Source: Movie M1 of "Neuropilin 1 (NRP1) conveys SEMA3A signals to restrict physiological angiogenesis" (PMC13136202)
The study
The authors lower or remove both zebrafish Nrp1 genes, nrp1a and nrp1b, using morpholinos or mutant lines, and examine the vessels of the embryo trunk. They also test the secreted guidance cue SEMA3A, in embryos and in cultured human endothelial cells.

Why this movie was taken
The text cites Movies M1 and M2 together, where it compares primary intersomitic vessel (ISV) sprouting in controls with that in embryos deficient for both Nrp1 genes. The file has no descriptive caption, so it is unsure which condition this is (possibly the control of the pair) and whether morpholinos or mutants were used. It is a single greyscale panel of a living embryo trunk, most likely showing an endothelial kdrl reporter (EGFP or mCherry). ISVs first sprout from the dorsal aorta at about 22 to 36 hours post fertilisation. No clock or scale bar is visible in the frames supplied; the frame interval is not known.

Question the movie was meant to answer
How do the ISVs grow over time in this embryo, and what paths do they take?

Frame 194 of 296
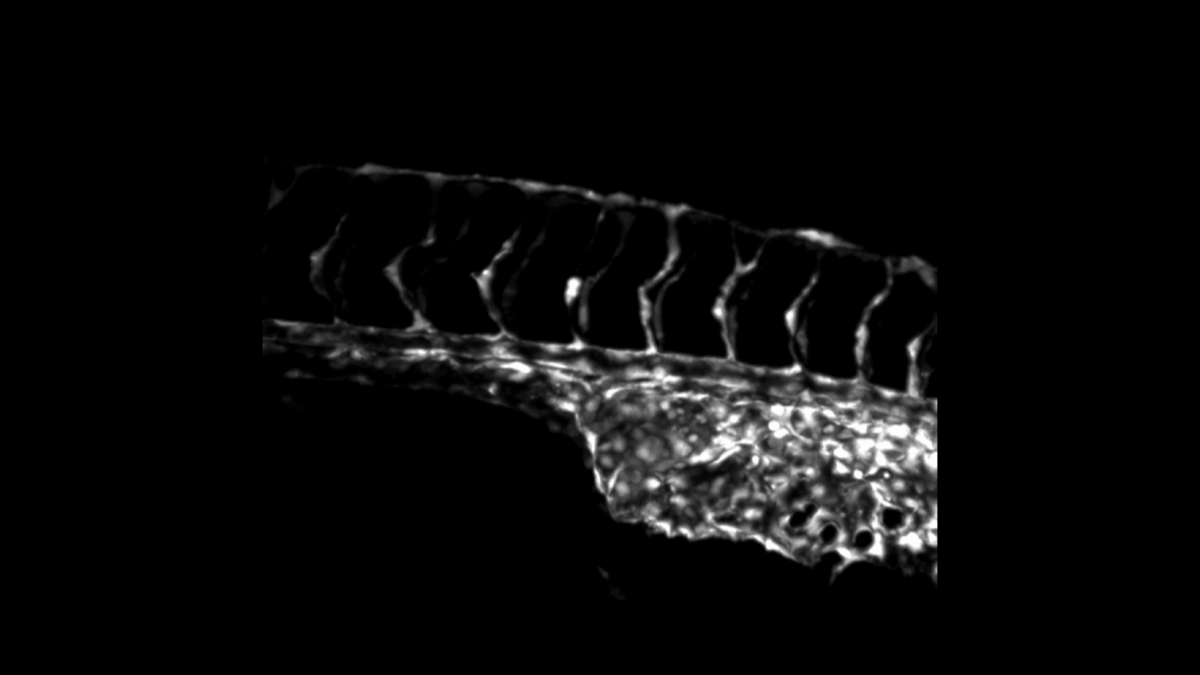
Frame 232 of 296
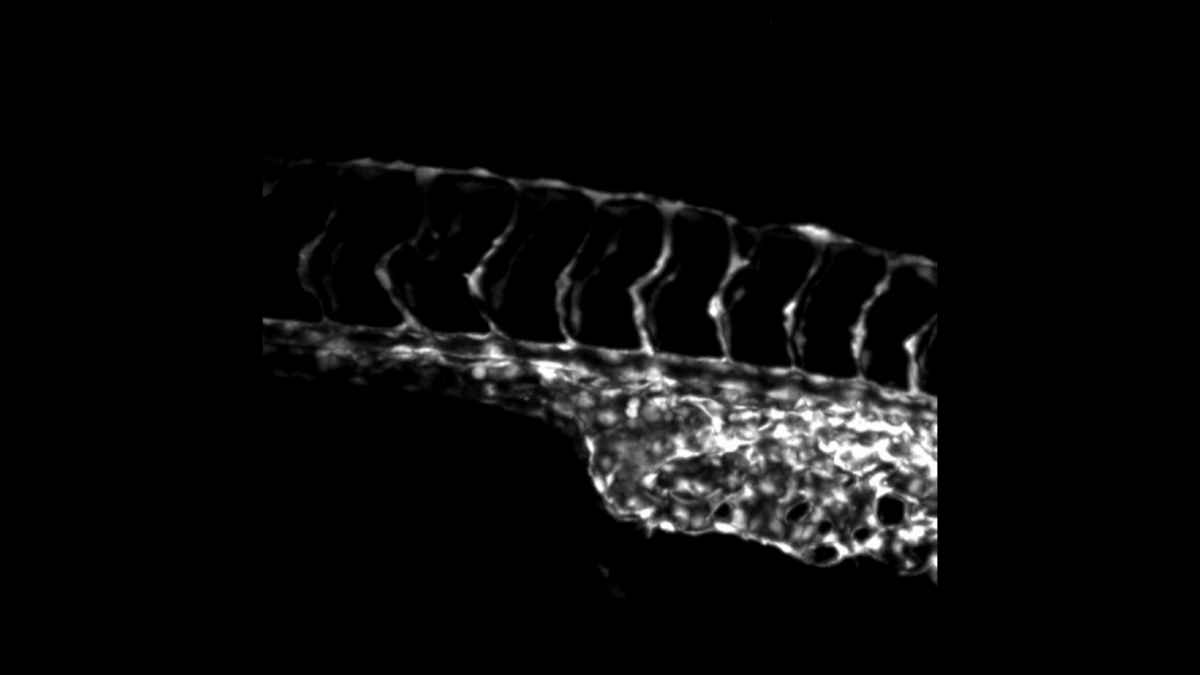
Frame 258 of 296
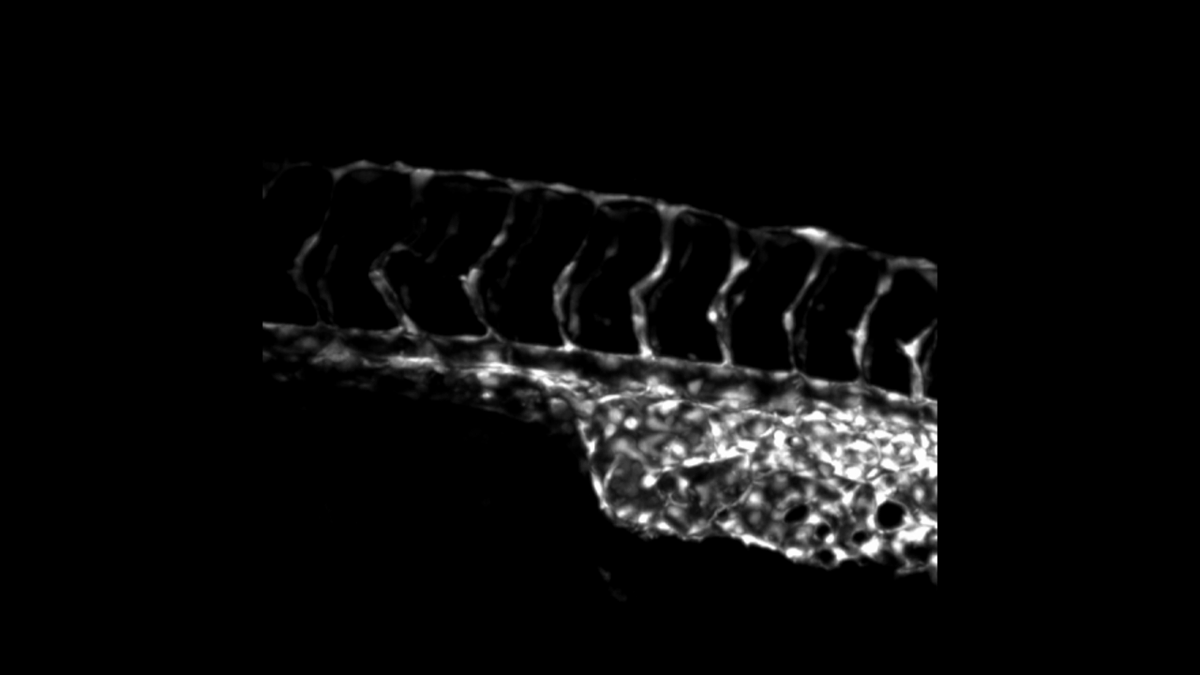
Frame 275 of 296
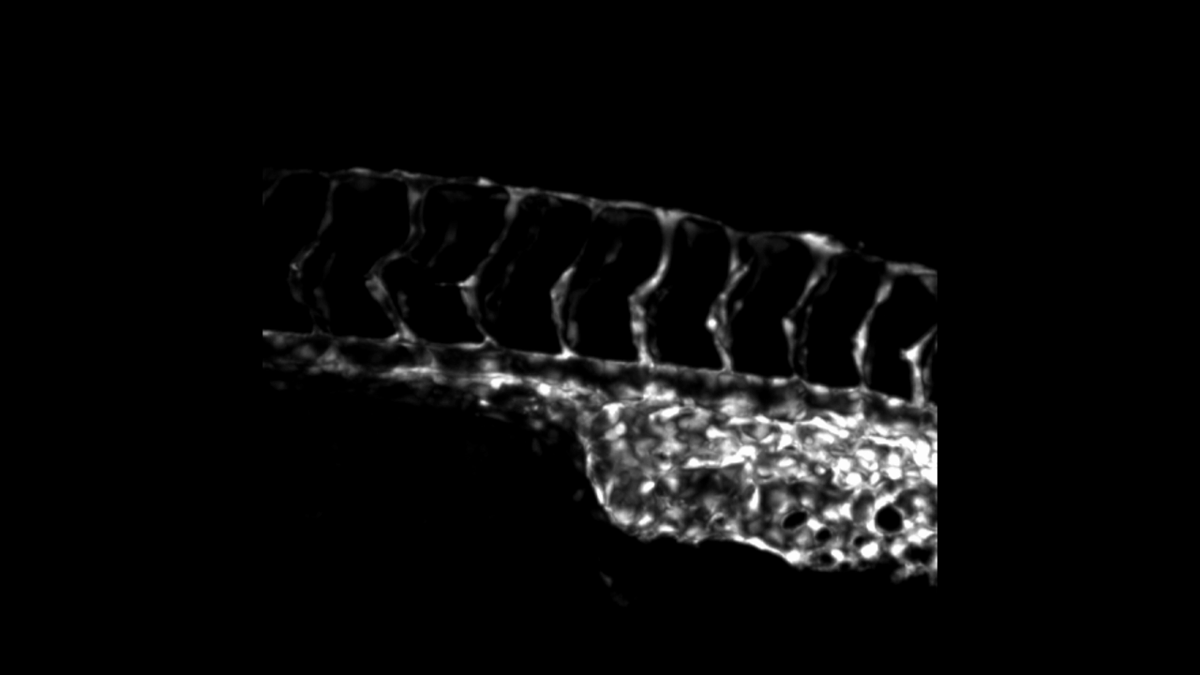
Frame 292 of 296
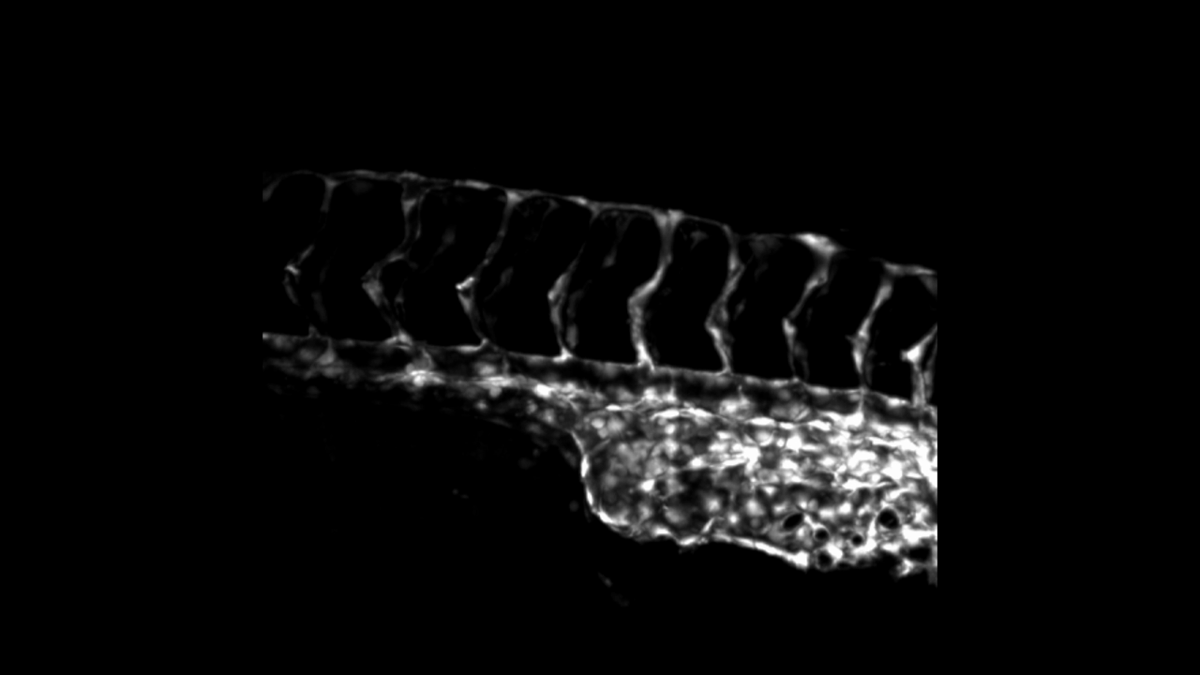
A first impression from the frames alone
Several mature ISVs put out side spurs near the bend late in the movie, after the DLAV has formed. Seen: the fourth makes a thin headward filament that lengthens and withdraws, the ninth makes side spikes, the tenth a head-directed spur, and the first shows a small bright spur at its bend from about frame 275, which the notes missed. Spurs on four vessels within a short window suggest a shared cue or stage. The bend probably marks the horizontal myoseptum. Inference: repulsion may be locally weak there, or an attractant may appear, so the control makes and withdraws probes at a site where branches could persist if NRP1/SEMA3A or PlexinD1 restraint were lost.

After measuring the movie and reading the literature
One vessel extends and withdraws a forward probe
In one zebrafish embryo with a single working Nrp1 gene copy, a trunk vessel extends a thin head-pointing probe from its bend and pulls it back, and two others show shorter spikes there; in one embryo lacking Nrp1, about two of six lasting cross-links also start from such a place.

Intersomitic vessels (ISVs) climb from the dorsal aorta and bend, apex towards the head, a little under halfway up. The first reader saw late spurs at that bend on four vessels and suggested locally weak repulsion. The needed tests cannot be run here: there is no wild-type movie, no myoseptum marker and one embryo per genotype. M1 is also not wild type; its caption gives nrp1a-/-;nrp1b+/-.

Of the four vessels, one holds up by measurement. The fourth ISV extends a thin headward filament to 23-27 px at frames 271-284, falling to 8 px at 292. The ninth and tenth show short spikes or a corner by eye, but their measured lengths (2-9 and 2-6 px) overlap a comparison vessel that itself gave isolated values up to 22 px. The first vessel's bright object lies inside a breaking vessel and is not a spur. There is no burst at 242, because the fourth ISV's bend carries a bump from about 177.

Headward skeleton ends cluster at 0.3-0.5 of trunk height, 44 of 46 from frame 242. These repeat a few vessels and include corners made by the bend. A stricter, less sensitive detector gave only 3-4 of 8 in the last nine time points at a similar height, and focus and position drift late.

I then asked whether mutant cross-links start from bend spurs. In M2, about 2 of 6 lasting links do: one clear filament that spans about 42 px from frame 151 and thickens, and one less certain case. About 4 of 6 start lower, higher or tailward, and another M2 bend bump forms no visible link. In M4 protrusions arise at all heights. M3, with one more working allele, also keeps headward filopodia at the bend of one vessel after most have gone. So bend probes are not specific to one genotype and are not the main source of bridges.

I favour ordinary residual filopodia at a branch-prone bend. An effect of Nrp1 on their persistence is possible, but it rests on one withdrawn filament and has counts against it. SEMA3A and PlexinD1 are untested.

The paper reports filopodia-studded ectopic sprouts in double mutants and ectopic ISVs in 1/12 embryos of M1's genotype. Figs 1-3, S1, S3 and S4 show no transient bend spurs as such. The nearest paper opened reports ectopic ISV branches at the horizontal myoseptum in rab13 3'UTR mutants. What remains new is a small descriptive case.

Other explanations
1. Reduced Nrp1 leaves the site poised, probes are abortive with one allele and stabilised with none (about 0.15): for, M1 withdrawal versus the M2 bridge at x~500; against, M2 bump at x~575 without a link, 4 of 6 M2 links elsewhere, M4 sprouts at all heights, M3 also has bend filopodia.
2. Bend geometry, projection or focus (about 0.15 as main account): for, skeleton corners, late focus and position change, contralateral vessels, weak second detector; against, the fourth-ISV filament is directly visible and changes smoothly.
3. Local attractant or start of a parachordal chain at the myoseptum (about 0.1): for, position and time; against, no marker and the one measured filament withdraws.
4. Cue switching on at frame 242: not supported; bumps begin at about 177.
5. First-ISV clump as a spur: rejected; in-vessel break, debris or image change, cause unknown.

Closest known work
Nearest: PMC7604621 (opened at passages). Wild-type ISVs pass the horizontal myoseptum efficiently; rab13 3'UTR mutants show a sevenfold rise in ectopic branches there. Same: ISV branching at that level. Differs: tip-cell pathfinding, other gene, not late spurs on finished vessels.
PMC5234075 (opened at passages): flt1 mutant side sprouts, 55% patent and 45% retracting. Differs: dorsal venous ISVs from about 2.5 days.
PMC6499541 (opened at passages): plxnd1 nulls have excess, interconnected ISVs; no bend spurs in passages read.
PMC5785718 (opened at passages): parachordal chain at the myoseptum needs motoneurons.
PMC13136202: source paper.
Left as new: only one extending-and-withdrawing headward filament in an nrp1a-/-;nrp1b+/- embryo after DLAV formation, a descriptive detail.

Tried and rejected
Synchronised onset at 242 (bumps from about 177). First-ISV clump as spur. M1 as wild-type control (it is nrp1a-/-;nrp1b+/-). Bend as the main origin of mutant links (about 2 of 6 in M2; M4 at all heights). Opening-based detector (weaker trend, misses thin vessels) and kymograph (dominated by bend). First skeleton script returned nothing, rewritten in a check. My earlier draft favoured an Nrp1-dependent stability reading; lowered after the M2 link count.

